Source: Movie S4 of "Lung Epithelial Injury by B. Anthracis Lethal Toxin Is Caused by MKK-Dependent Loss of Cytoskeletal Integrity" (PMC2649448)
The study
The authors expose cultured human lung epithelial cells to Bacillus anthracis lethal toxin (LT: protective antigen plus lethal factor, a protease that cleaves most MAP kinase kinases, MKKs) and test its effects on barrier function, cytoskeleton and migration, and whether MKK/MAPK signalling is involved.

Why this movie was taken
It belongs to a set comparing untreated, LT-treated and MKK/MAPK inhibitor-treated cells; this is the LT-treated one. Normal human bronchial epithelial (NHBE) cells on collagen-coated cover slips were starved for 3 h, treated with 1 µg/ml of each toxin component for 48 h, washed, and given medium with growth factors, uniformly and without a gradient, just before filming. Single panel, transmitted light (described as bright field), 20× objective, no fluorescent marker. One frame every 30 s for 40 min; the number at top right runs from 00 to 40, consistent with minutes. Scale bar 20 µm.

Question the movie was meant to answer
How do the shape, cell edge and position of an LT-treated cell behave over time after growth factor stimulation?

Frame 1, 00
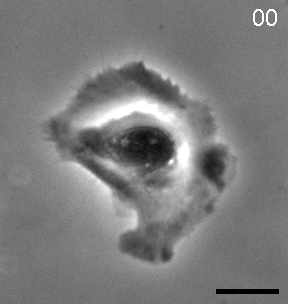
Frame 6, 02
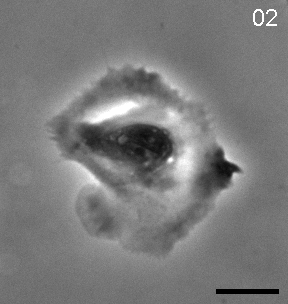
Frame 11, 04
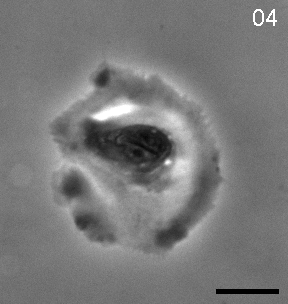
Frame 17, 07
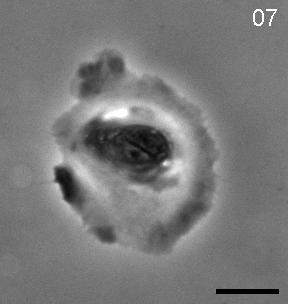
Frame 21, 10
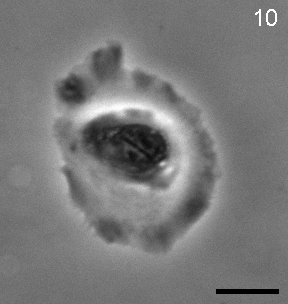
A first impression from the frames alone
One flank position is reused: dense patch, ruffle, fibre-fringed knob, then a fixed ridge. Seen in frames: a dense patch with a spike occupies this flank at frames 1-7 and disperses. A new dark point and veil arise at nearly the same place at 26 and grow into a ruffle. That collapses to a knob around 39-55, and a thin radial ridge remains there until 81. The notes treat these as separate competing sites. Inference: a lasting local feature, such as an adhesion cluster, membrane fold, collagen irregularity or cortical scaffold, may bias where protrusions restart. The edge would then have positional memory even though it has no stable front.

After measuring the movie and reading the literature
One edge spot restarts once, not a memory
On one side of a single toxin-treated lung cell a ruffle fades and another starts about 10 minutes later within about 5 micrometres, but across that cell's whole edge only 3 of 12 protrusion events began near an earlier one, which is what chance predicts.

The right flank of this one LT-treated bronchial cell hosts two ruffles in succession, but the tests that positional memory needs came out against it: 3 of 12 advance events began within 10° of an earlier one, as many as random placement gives. The tests that would show a cause (adhesion and actin imaging, collagen imaging, many cells) cannot be run here.

What is seen. A dense patch with a spike stands at the flank in frames 1-7, fades, and the edge pulls back from 31.8 to 25.2 µm from a fixed centre. At frames 21-23 a new bulge begins 2-4° and about 4.5 µm from where the first stood, mostly radially inward. It regrows, collapses into a dark knob fringed with fibres, and leaves a thin radial ridge that holds its place within a few pixels in frames 61-79.

What measuring changes. The last three stages are one continuous event, so there is 1 restart, not a chain. The second ruffle slides about 11.5 µm along the flank and comes back. After the ridge forms, 0 of 2 later flank onsets begin there; they start 7.6 and 10.5 µm away on either side and leave the ridge as a cleft. A feature that favours restarting should do the opposite. A similar line forms on the left flank beside another shrinking knob.

Chance. Cell-fixed angle (3 of 12 vs 2.96 expected) and substrate distance (2 of 12 within 6.5 µm vs 2.76) agree with the fixed-angle result, and no p fell below 0.20 over five detector settings. The test would usually catch frequent reuse (power 0.96 at 75%) but not occasional reuse (0.23 at 25%), so weak memory is not excluded. In 0 of 4 other movies was clustering above chance, but two of those traces failed and two were flawed. Sideways-moving ruffles are visible in both other LT movies opened.

Against my reading. A retraction fibre stood at the restart site in the quiet interval and faded as the bulge appeared, so a local cause for this single event is possible. But nine stronger edge peaks had no onset nearby at that time, and adhesions cannot be seen.

The source paper already reports large, mobile, randomly oriented protrusions; its Figs 3, 4, 5, S3 and S4 show no site reuse. Transient, travelling lamellipodia with cycles of about ten minutes are known (PMC3914813). This is an ordinary case, counted in one cell.

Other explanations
(a) A retraction fibre or left-behind adhesion seeded this 1 restart, about 20%.
For: in frames 10-18 a thin fibre runs out from the edge near (212-221, 174-181), fades by 20-21, and the bulge appears at about (219,175) in frames 21-23 (by eye).
Against: 9 of the 14 other signal peaks outside the edge were stronger (18° scored 3.6), and none of the 9 lay within 10° of an onset at frames 21-23; this detector also responds to corners. The later fibre fringe (frames 42-46) was followed by no onset at the knob. Adhesions untested.

(b) A lasting local feature that promotes restarts (collagen flaw, scaffold, adhesion cluster), about 5%.
Against: clustering at chance in fixed, cell-fixed and substrate measures; 0 of 2 later flank onsets at the ridge.

(c) Corner preference: not separately tested; overlaps (a).

(d) Artefact (drift, focus, splice): rejected. Frame differences stay at 4.4-7.4 with no repeats, x drift about 2 px, changes are local.

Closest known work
Nearest: PMC3914813 (passages read), Formation of Transient Lamellipodia. Same: protrusions 'repeatedly appear and retract in all directions', can travel along the perimeter, and epithelial cycles take about 10 min. Differs: an excitable-dynamics model, not LT cells, no site-reuse count.

PMC3237434 (passages read): growth-factor-stimulated fibroblasts on square islands extend lamellipodia from adhesion-rich corners. Bears on rivals (a) and (c). Differs: imposed shape.

PMC8257581 (passages read): MDCK cells leave footprints that guide later paths. Differs: whole-cell paths over hours.

From memory, not found in checks: curvature-sensing I-BAR proteins re-seeding protrusions.

Left as new: only the count for this one cell (reuse at chance). No new biology is claimed.

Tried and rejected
Threshold segmentation lost the pale lower edge; replaced by edge tracing. The angular fibre detector responds to corners and knobs, so it is weak evidence. The tracker failed in S5, missed the main ruffle in S10 and took wrong edges in parts of S2 and S3. Vertical drift by patch correlation was unreliable. Cell-fixed and substrate-distance clustering, and five detector settings, were run after the first draft and also found nothing. My first draft said ten stronger fibre peaks and lobes 7 and 10 µm away; corrected to nine, and to 7.6 and 10.5 µm from the ridge.

